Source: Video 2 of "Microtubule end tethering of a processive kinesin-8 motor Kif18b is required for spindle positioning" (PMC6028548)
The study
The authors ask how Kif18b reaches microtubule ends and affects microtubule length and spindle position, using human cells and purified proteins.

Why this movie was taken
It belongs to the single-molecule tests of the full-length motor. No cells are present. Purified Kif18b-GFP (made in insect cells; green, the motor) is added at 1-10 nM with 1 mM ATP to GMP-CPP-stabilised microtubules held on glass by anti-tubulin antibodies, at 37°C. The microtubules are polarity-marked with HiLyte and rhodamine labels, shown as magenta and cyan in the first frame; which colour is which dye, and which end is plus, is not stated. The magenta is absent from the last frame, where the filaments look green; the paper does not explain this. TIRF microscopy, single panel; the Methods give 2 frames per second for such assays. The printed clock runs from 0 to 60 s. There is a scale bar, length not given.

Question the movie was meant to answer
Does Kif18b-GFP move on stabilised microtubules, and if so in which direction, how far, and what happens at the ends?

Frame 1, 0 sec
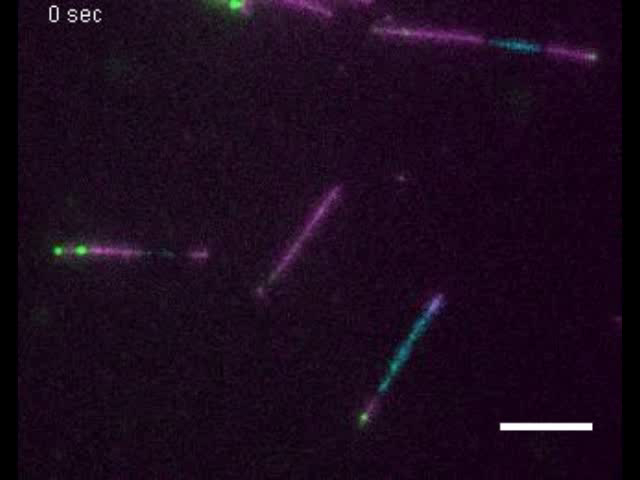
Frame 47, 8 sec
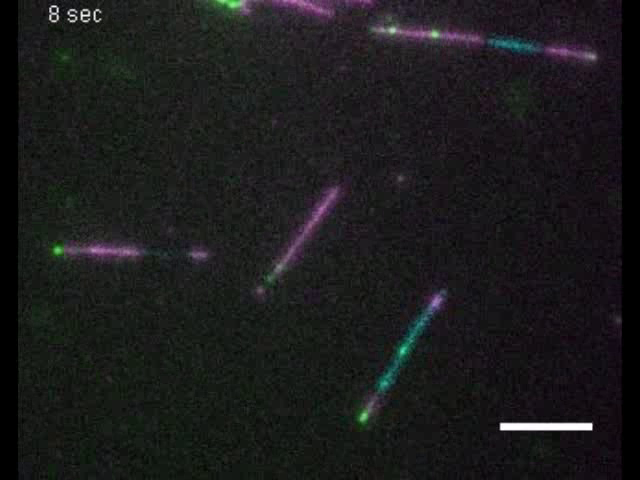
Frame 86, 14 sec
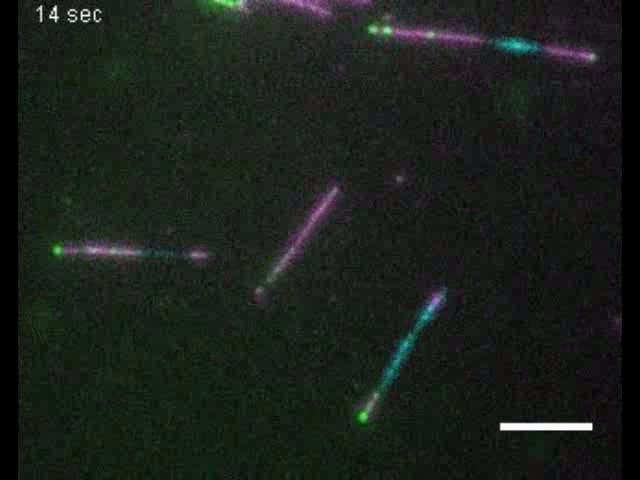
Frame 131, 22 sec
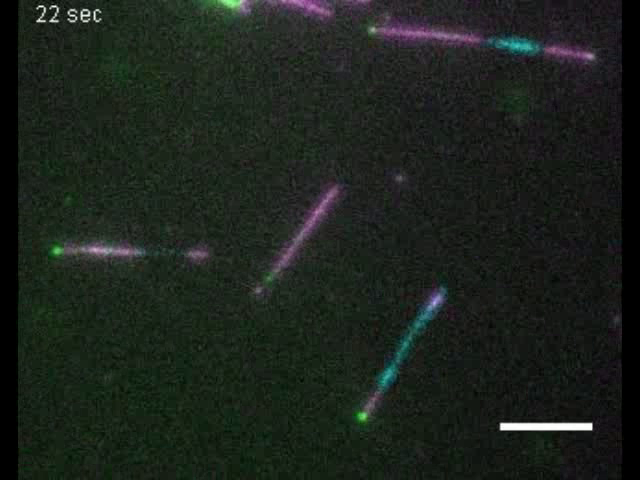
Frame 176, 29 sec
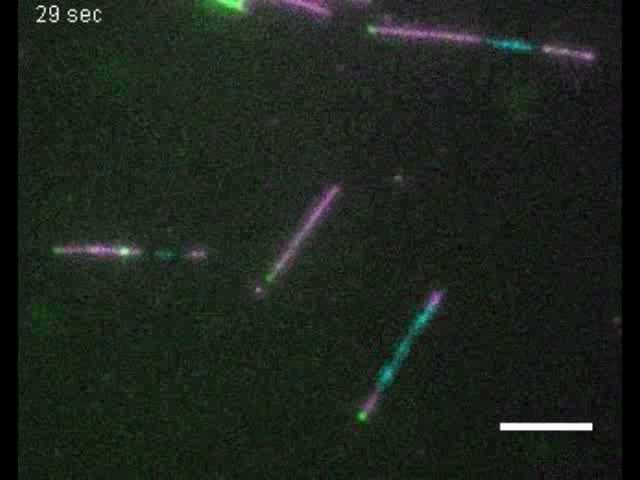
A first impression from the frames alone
Motor stays at the probable minus end for about 25 s, then motors leave it and walk away. Seen: a motor spot sits at the shorter-arm tip from the start. At about 25 and 27 s motors leave it and walk inward at ordinary speed, and one crosses the whole filament. A weak spot is visible there again later. A plus-end walker with ATP should leave a minus end at once. Inference: the signal could be one motor held inactive (autoinhibited, tail-bound or blocked) that then switched to walking. It could also be a series of motors preferring to land at this end, or a small cluster shedding walkers. The first option would be a visible static-to-processive switch in full-length Kif18b.

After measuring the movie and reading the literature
Motor spot lingers at the microtubule's wrong end
On one of four microtubules a fluorescent motor spot sat for about 24 seconds at the end this motor normally walks away from, but when two motors set off from there the brightness jumped suddenly, so most of what walked away had probably just landed and a parked motor switching on is not shown.

What cannot be tested comes first. The other movie shows a cell, there is no tail-deleted control, and the event was seen once, on 1 of 4 minus ends. The one decisive test available, conservation of brightness at departure, came out against the first reader's main idea.

Kif18b walks to plus ends, so a spot resting on a minus end in ATP is unexpected. Fig. 5C is a kymograph of this filament and labels this tip '-'. It also shows the bright line at that tip, fading where two tracks begin. The event is thus printed, with no comment found in the text read.

The static spot is real. Rhodamine leaks into green, and this tip is slightly bright in rhodamine, but the tip's green-to-red ratio is 0.77-0.95 until about 30 s and then matches the neighbouring arm at about 0.6. The 'weak spot seen again later' is therefore mostly leakage. Green excess was 207-231 in the first 16 s, 145 in 18-24.5 s and 2 after 28.5 s. Until 20 s its position was steady, relative both to the tip and to the glass, so a particle stuck beside the tip is not excluded.

Two walkers leave at about 25 and 26-27 s at ordinary speed. If a parked motor had simply begun to walk, the green on this arm would have stayed constant. Instead it jumped within one half-second frame from 98 to 495. The largest such jump elsewhere in the trace is less than a third as big. The added signal is about that of both walkers together. Tip rhodamine rose only 5-12%, so the tip coming down to the glass does not explain it. The likeliest account is that one or more motors landed at or beside the tip at 25 s and walked away.

What became of the static particle is unknown. Its loss within about 3 s of the departures, and its slight inward shift at 20-24 s, keep open that it walked off too; I give that 0.3. Bleaching, detachment, displacement or glass sticking fit as well. Autoinhibition and tail binding are untested here.

On the other three filaments, the walkers starting nearest the minus end began 0.6-1.7 µm inside it; the two that can be judged had no earlier spot there. Kif18A is thought partly autoinhibited by its tail, yet its isolated tail diffuses. Ten limited searches showed no kinesin-8 parked at a minus end and then walking. Raw two-channel data, with full-length and tail-deleted motors, would settle the case.

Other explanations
1. One autoinhibited or tail-bound motor that switches on. For: static, then lost when walkers leave; inward shift at 20-24 s. Against: two walkers, and green rises by about 370 in one frame instead of being conserved. As the whole account 0.05; as one component, any kind of hold, 0.3.
2. Small cluster shedding walkers. For: the paper says some Kif18b-GFP may oligomerise on microtubules. Against: held signal is about one walker or less before 25 s; tip rhodamine changes too little for dimming by height to hide a cluster. 0.08.
3. An oligomer or two motors landing at 25.0 s and leaving as two tracks, unrelated to the static spot. For: the added signal equals about both walkers. Against: needs coincident loss of the static spot. Included in the best explanation; 0.45 on its own.
4. Repeated short landings at the tip from the start. Against: 2-s means stay at or above 125 and position is steady until 20 s. For: the excess is not level (219 to 143 at 17 s). 0.08.
5. Rhodamine bleed-through only. Against: ratio 0.77-0.95 versus 0.59 on the lattice. Early spot 0.04; it explains most of the later weak spot.
6. GFP particle stuck to the glass beside the tip. For: steady relative to the glass to 0.5 px for 20 s, at least as steady as relative to the tip. Against: loss coincides with departures. 0.2.
Rivals 5 and 6 concern the nature of the spot, rivals 1-4 the departures, so the numbers do not sum to 1.

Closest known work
Nearest: PMC6028548 (source, opened): the same event is plotted in Fig. 5C. What is left as new is only the measurement that arm brightness jumps at 25.0 s, which argues against a simple switch.
PMC11549086 (opened at search terms; Kif18A with HURP): counts stationary motors and infers partial tail autoinhibition from run frequency. Same family and idea; different motor, no minus-end static-to-walking event in the passages read.
PMC7617936 (opened at search terms; Kif18b-MCAK-EB3, same laboratory): Kif18b-GFP accumulates at plus ends; no minus-end holding found in the passages read.
PMC3213134 (opened at search terms; Kif18A tail): the isolated tail diffuses and is not immobile, against a simple tail anchor by analogy.
PMC5399559 (opened at search terms; Xenopus Kif18A): processive, tail-dependent; no match found.
PMC2661964 (opened at search terms; KIF1A): autoinhibition there lowers binding and motility events; no long end-bound static state found.
PMC8044202 (search opening only, not opened; Kip3 model): brief stick-slip within runs.

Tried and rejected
First script failed on a missing module. First kymographs of the other filaments were misplaced, redone. A fixed-position tip fit under-read near departure because the spot shifts inward; integrated excess used instead. Red step sizes are weak evidence: motor tracks leak into red, and red tip excess against the late profile is negative early (-157 +- 38 at 0-8 s), a slow change opposite in sign to the green. Lattice green was also low early (-149 at 0-2 s, near 0 by 10 s), so early totals under-read. Tip dimming by height above the glass was tested and is too small. My first version said the spot follows the tip rather than the glass; a check does not support that and it is withdrawn. The last frame, pure green, still shows about 56 at the tip against 25 on the arm: a single frame with other display scaling, compatible with bleed-through or a new motor, left undecided.

